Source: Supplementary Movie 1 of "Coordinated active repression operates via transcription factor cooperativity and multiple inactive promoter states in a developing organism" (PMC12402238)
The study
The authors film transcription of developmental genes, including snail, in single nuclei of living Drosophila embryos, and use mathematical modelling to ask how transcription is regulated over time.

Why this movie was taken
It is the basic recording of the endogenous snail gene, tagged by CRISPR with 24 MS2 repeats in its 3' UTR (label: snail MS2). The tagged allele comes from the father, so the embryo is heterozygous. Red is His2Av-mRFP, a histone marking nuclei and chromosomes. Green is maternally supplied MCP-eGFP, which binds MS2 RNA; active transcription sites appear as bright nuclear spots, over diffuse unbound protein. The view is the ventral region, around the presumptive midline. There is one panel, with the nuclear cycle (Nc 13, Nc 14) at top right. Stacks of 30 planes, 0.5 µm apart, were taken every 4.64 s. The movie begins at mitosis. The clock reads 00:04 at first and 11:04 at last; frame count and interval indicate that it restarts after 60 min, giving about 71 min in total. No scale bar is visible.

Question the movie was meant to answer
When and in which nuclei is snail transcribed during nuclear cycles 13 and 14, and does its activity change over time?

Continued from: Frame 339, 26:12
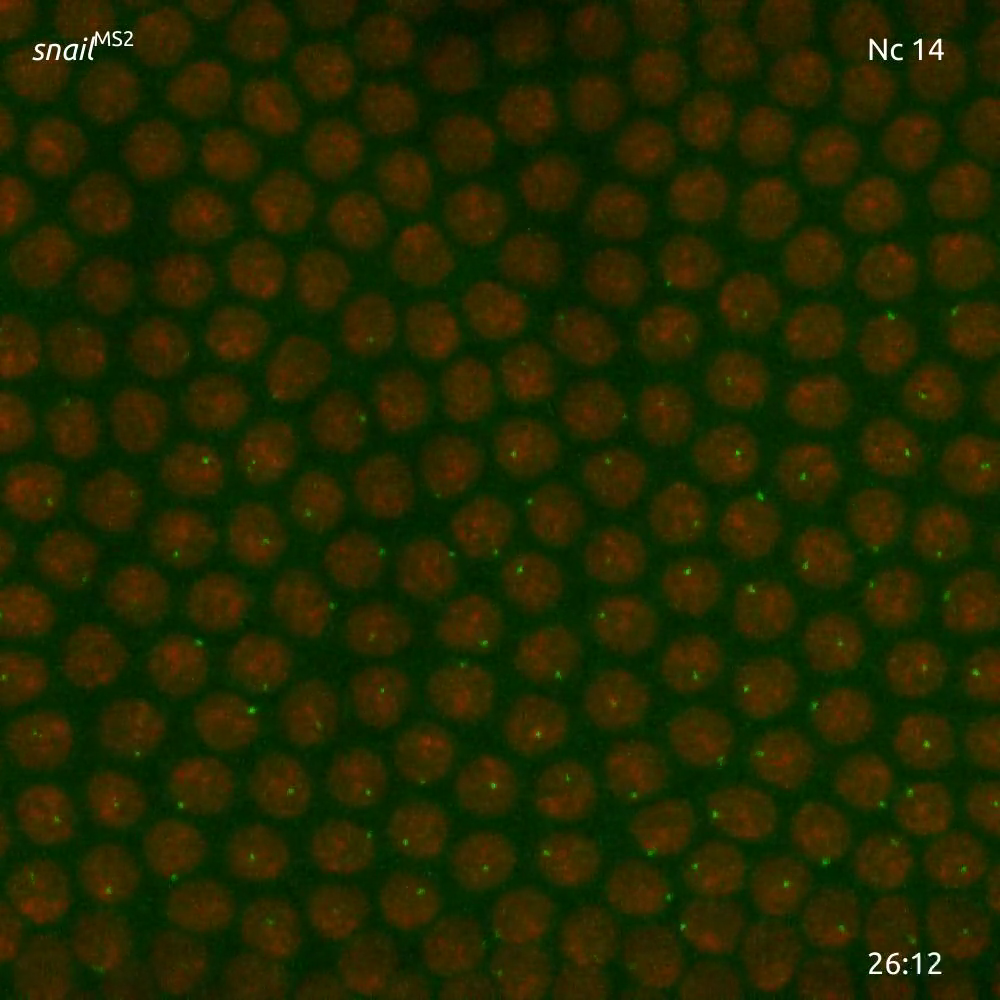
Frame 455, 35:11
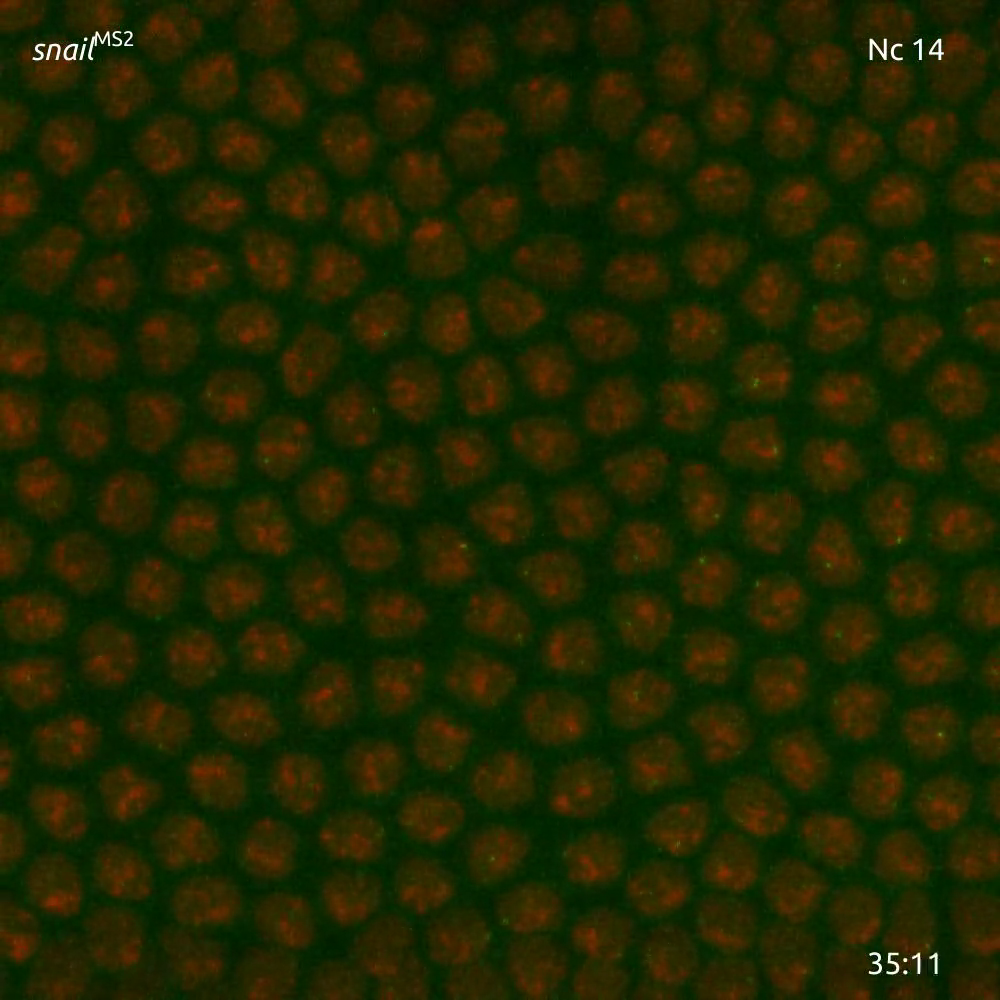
Nuclei of the active territory keep reducing snail output well into interphase of cycle 14, extending the fall that began soon after the 22:10 peak. MCP spots first lose brightness and then number: about 100 remain at 26:12 and 90 at 29:27, but only about 60 at 31:00 and under 20 by 34:06, when total spot signal is down by nearly nine tenths from 26:12. Some loci fade and return, several with doubled spots, so output falls in an irregular, nucleus-by-nucleus way. The survivors lie mostly toward one end of the territory.

Unlike the earlier mitotic shutdown, this loss takes minutes, and no nucleus condenses mitotic chromosomes. Initiation has probably become rarer or weaker. Snail protein may be repressing its own gene, a feedback that work in other fly embryos places at the proximal enhancer (PMC12135202), or activator input may be changing. Diffuse MCP falls by only about a twentieth, so bleaching or reporter depletion cannot explain the loss, although shifting depth could hide the weakest spots.

His2Av meanwhile gathers into coarser foci and strands, probably as heterochromatin matures, and many nuclei become angular, perhaps as cellularization and cytoskeletal crowding shape them. Because the silent flank shows the same remodelling, it alone cannot explain snail's decline.

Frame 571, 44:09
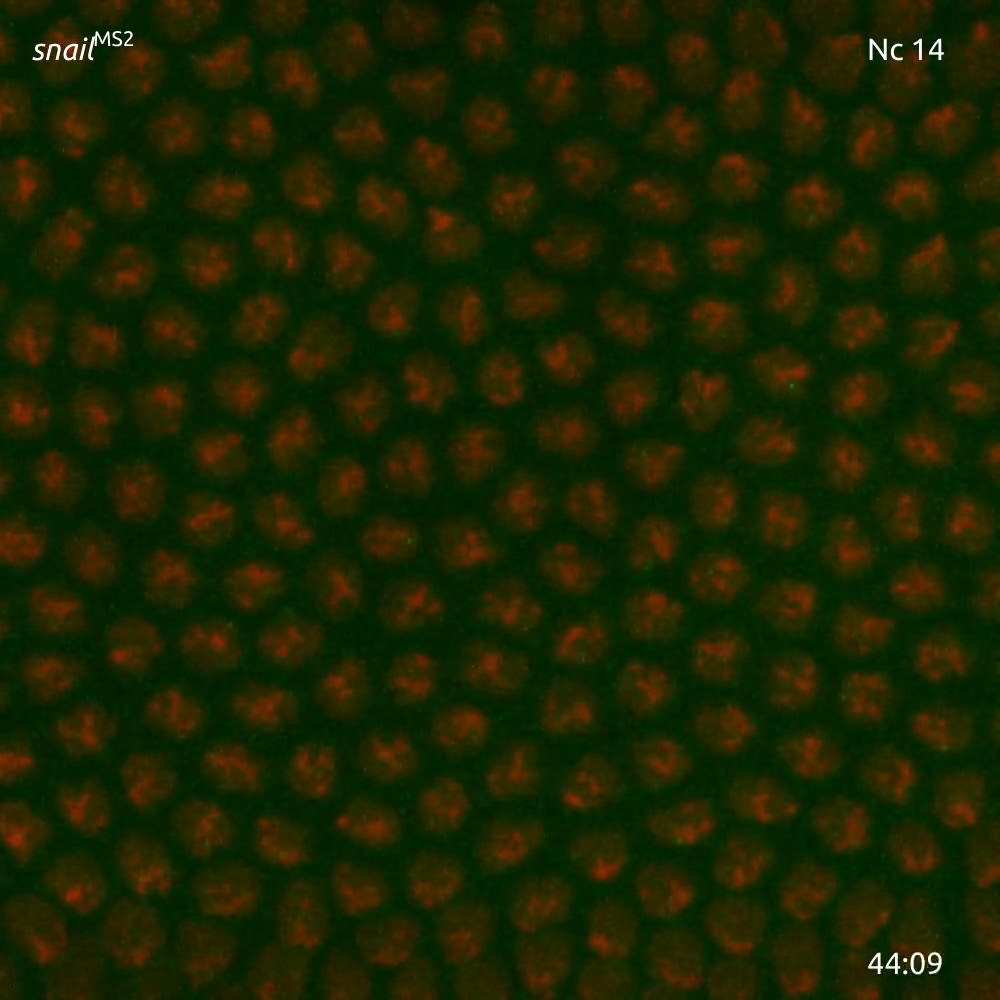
Nuclei of the snail territory settle into a low-output state, with tagged loci now firing only rarely. MCP spots still mark a scatter of nuclei at 35:11–36:34, grow fainter by 38:07, and after about 39:40 only isolated, weak ones remain, including one in the end of the territory that declined last. Because faint signals still appear, the locus probably retains occasional initiation rather than being permanently closed. Snail autorepression would fit this sustained low state, but neither Snail protein nor activator input is visible, and bleaching or depth could hide weak spots. Less nascent RNA need not mean loss of snail function, since mRNA and protein already made may persist.

Across the field, nuclei gradually show narrower profiles and His2Av gathers into thicker central strands, without mitotic figures. In cycle 14 embryos generally, microtubules and lamina proteins drive nuclei to lengthen along the apical-basal axis as cellularization proceeds; that probably narrows these profiles, although focal depth could contribute.

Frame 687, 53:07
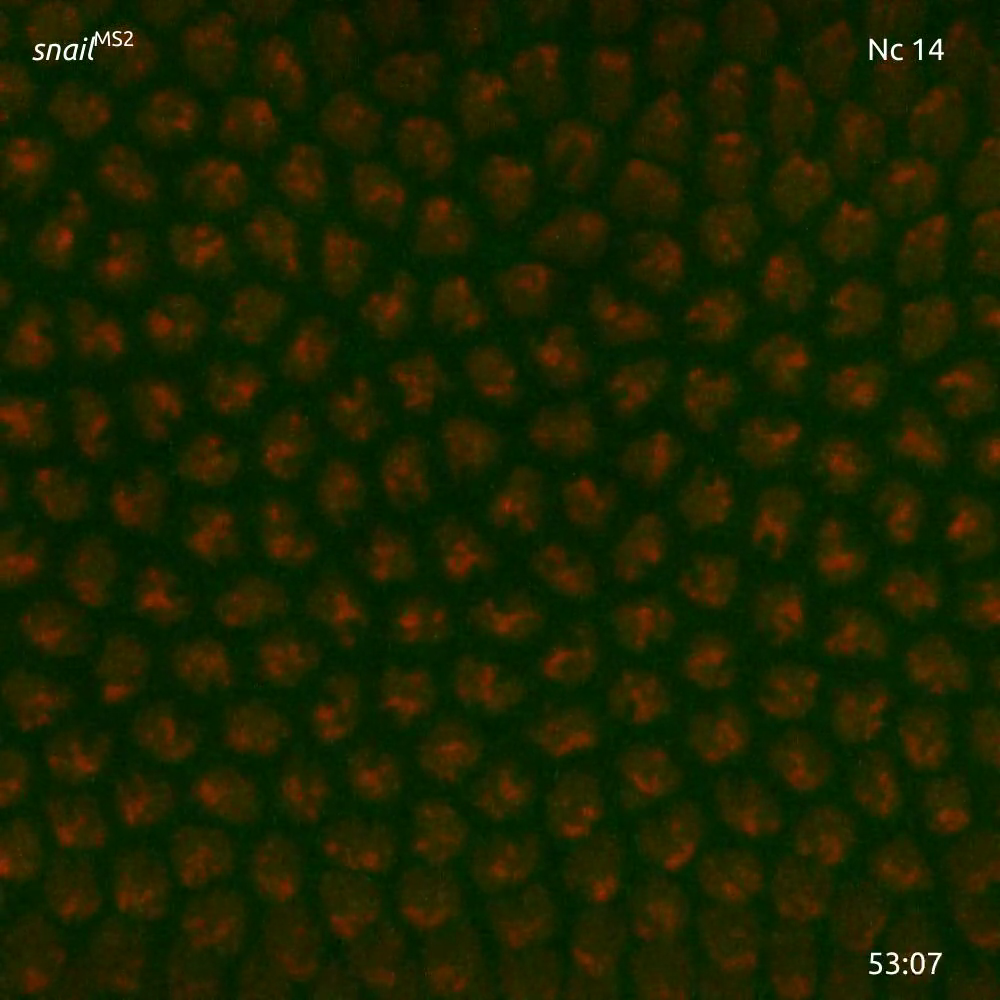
The snail territory stays in its low-output state as cycle 14 interphase lengthens. The few weak MCP spots of 44:09 are gone or barely distinguishable by 53:07, and no wave of reactivation follows, so tagged loci now initiate too rarely to give sustained signal. Autorepression remains a plausible cause, though weak spots could be missed as nuclei extend in depth or the reporter bleaches.

The nuclei continue to remodel without dividing. His2Av gathers into coarser clumps, often lobed or displaced to one side, probably reflecting maturing heterochromatin in an increasingly constrained nucleus. Toward two opposite margins, where the embryo surface probably curves away, profiles become stretched while central ones stay compact. This supports apical-basal lengthening, since tall nuclei would look longer when seen obliquely.

Neighbours keep their spacing and do not converge on a midline furrow, so ventral cells are probably still cellularizing; snail's peak output has passed before any visible invagination.

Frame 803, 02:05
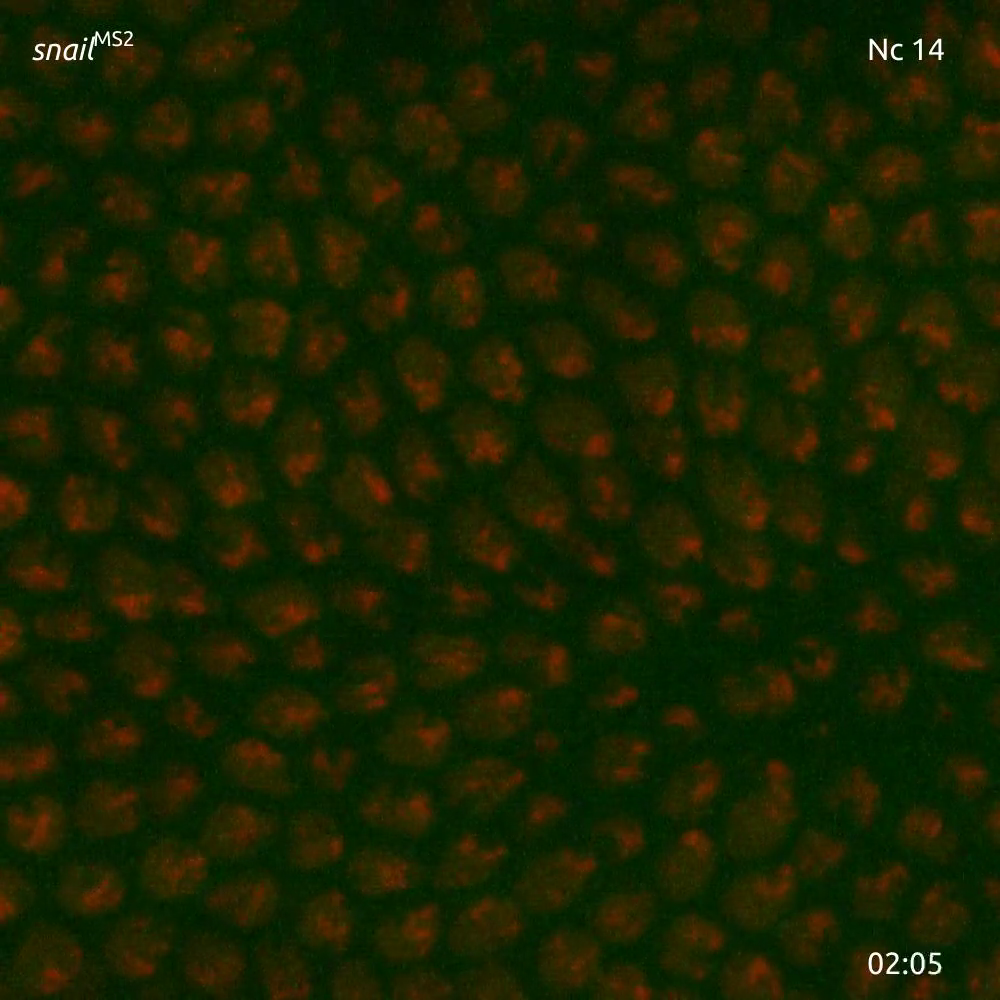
The ventral cells now appear to begin gastrulation, the behaviour that snail and twist products prepare them for. Nuclei keep nearly regular spacing until about 59:09. By 00:42 (60:42) large and shrunken His2Av profiles lie side by side, and by 02:05 (62:05) a band holds scattered small remnants around a nucleus-poor gap, deepest at one end. Some cells are probably constricting their apices and pushing nuclei basally, out of the imaged depth, while neighbours lag. In other fly embryos, Twist targets such as Fog and T48 activate Rho and myosin II, and Snail helps assemble this contractile machinery.

Many profiles beside the band are drawn out along it, as expected if tension limits shortening along the furrow's length. The gap probably marks an incipient ventral furrow, though no membrane or myosin label confirms constriction.

No clear MCP spots return, so these movements start long after peak snail transcription, probably using mRNA and protein already made.

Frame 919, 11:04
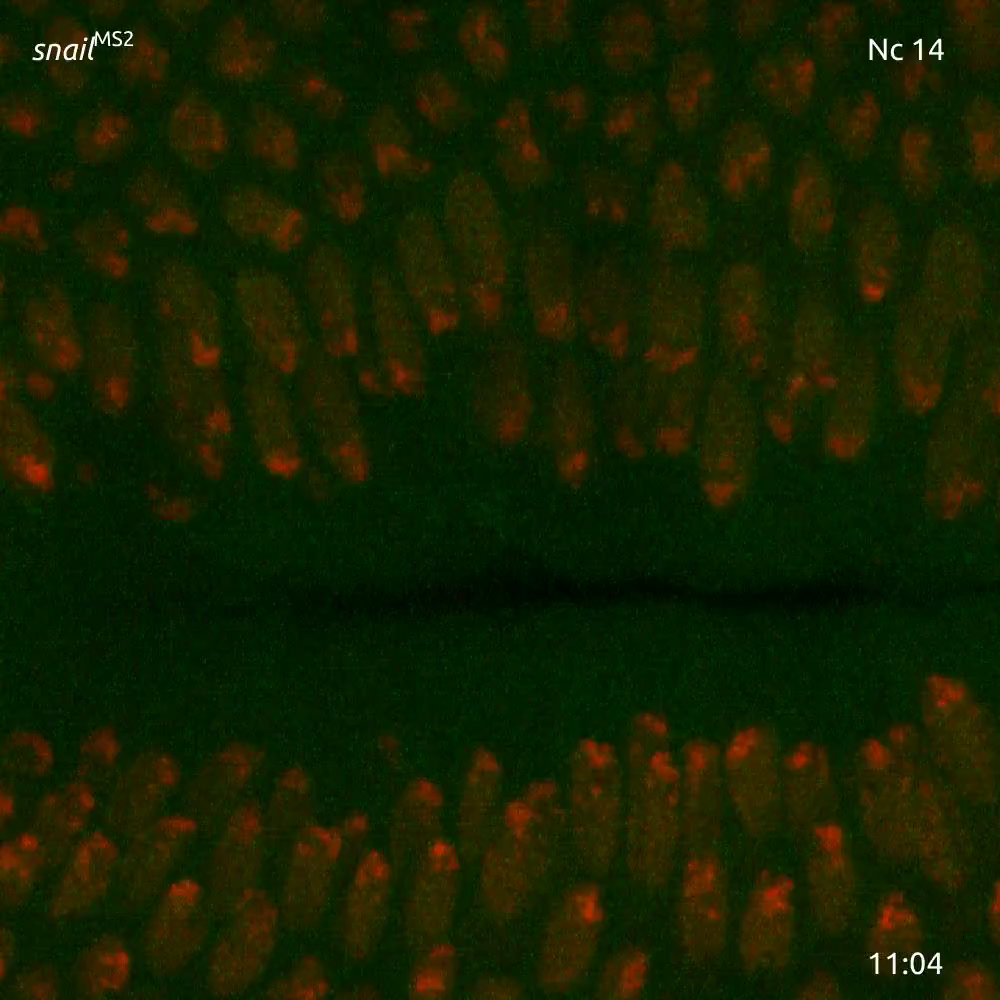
The ventral cells are invaginating, and the nucleus-poor gap of 02:05 becomes a clear ventral furrow. It widens first at the end where it was deepest (03:29–05:02) and extends along the midline to the other end by about 08:07–11:04, as remaining nuclei vanish, probably carried basally. Diffuse MCP persists there, so the gap still contains cytoplasm, probably of constricted apices; the narrow MCP-poor slit, faint at 07:58, clear by 08:54 and then lengthening from the same end, is probably the cleft between infolding surfaces.

Flanking cells appear to tilt toward the furrow, as expected if apical actomyosin pulls on them through adherens junctions. Their tall nuclei now lie partly sideways, with His2Av-rich foci facing the furrow from both sides. Pericentromeric heterochromatin is known to sit apically in these embryos, so this marks apical ends and supports apical-basal lengthening. The long axes now cross the furrow, whereas many profiles beside the band ran along it at 02:05; this turn probably reflects tall nuclei being laid over as their cells tilt.

No clear MCP spots return: the fold forms without detectable renewed snail transcription.

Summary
In ventral nuclei, Dorsal and Twist are known to activate snail, whose product prepares mesoderm to invaginate; MCP spots report nascent RNA from the single tagged paternal allele. No spots appear during the first mitosis (00:04–01:18). As His2Av-marked chromatin reopens, loci start firing at 04:05–05:01 and keep a fluctuating output through cycle 13. The next mitosis silences them mainly between 11:49 and 12:36, each nucleus losing its spot roughly as its own chromosomes condense, and anaphase follows at 13:50–14:46. Chromatin reopens from about 16:00, and snail restarts at about 18:56–20:11 and peaks early, at 21:30–22:10. It then declines over minutes without mitosis, to about three fifths of peak by 26:12, few spots by 35:11 and isolated ones after 39:40. Diffuse MCP barely changes during the fall, so bleaching is not the cause; autorepression by Snail or changing activator input could be. Nuclei meanwhile appear to lengthen, and from about 60 min midline nuclei leave the imaged depth. A clear furrow forms by 71:04 inside the formerly active territory, probably using mRNA and protein already made.

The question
The movie answers this clearly in outline and only partly in detail. Snail is active in interphase of both cycles, from about 04:05–05:01 to 12:08 and again from about 18:56–20:11. It fires in most nuclei of a ventral territory, while one flank stays largely silent and border nuclei fire late, weakly or briefly (26:12). The opposite border is not resolved. Activity does change: it shuts off within a minute at mitosis (11:49 versus 12:36), and within cycle 14 it peaks near 22 min and falls gradually (26:12, 35:11, 44:09), with no visible return by 71:04. Burst kinetics need single-locus traces, and the movie cannot identify the cause of the decline. In the same study's recording of tagged Snail (another embryo), ventral nuclei already hold some Snail in cycle 13 and gain more through early and mid cycle 14, timing that fits autorepression. The sog-MS2 recording also declines within cycle 14, so falling output alone does not prove a snail-specific feedback.

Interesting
First, a central band condenses, separates and reopens its chromosomes ahead of its flanks, with anaphase crossing the field in under a minute. A Cdk1 wave independent of snail probably sets this order. I am sure of the order, not the cause; a Cdk1 biosensor with snail-MS2, plus Chk1 perturbation, would test it.

Second, three nuclei fail to divide in the first mitosis, never show a clear snail spot and skip the next mitosis; one dips out of view and returns, and all three shrink away between about 22:20 and 25:08 while their neighbours persist. They may be DNA-damaged nuclei being dropped from the cortex. Their failure and loss are clear, the damage a guess; laser-induced breaks, a damage marker and a centrosome marker would test it.

Third, the cycle 14 decline is uneven: the last active nuclei cluster toward one end of the territory. This could reflect graded activator or Snail input along the embryo axis. I am moderately sure, since imaging depth may contribute; imaging tagged Snail protein and snail-MS2 in the same nuclei, and repeating this in snail mutants lacking repressor function, would test it.

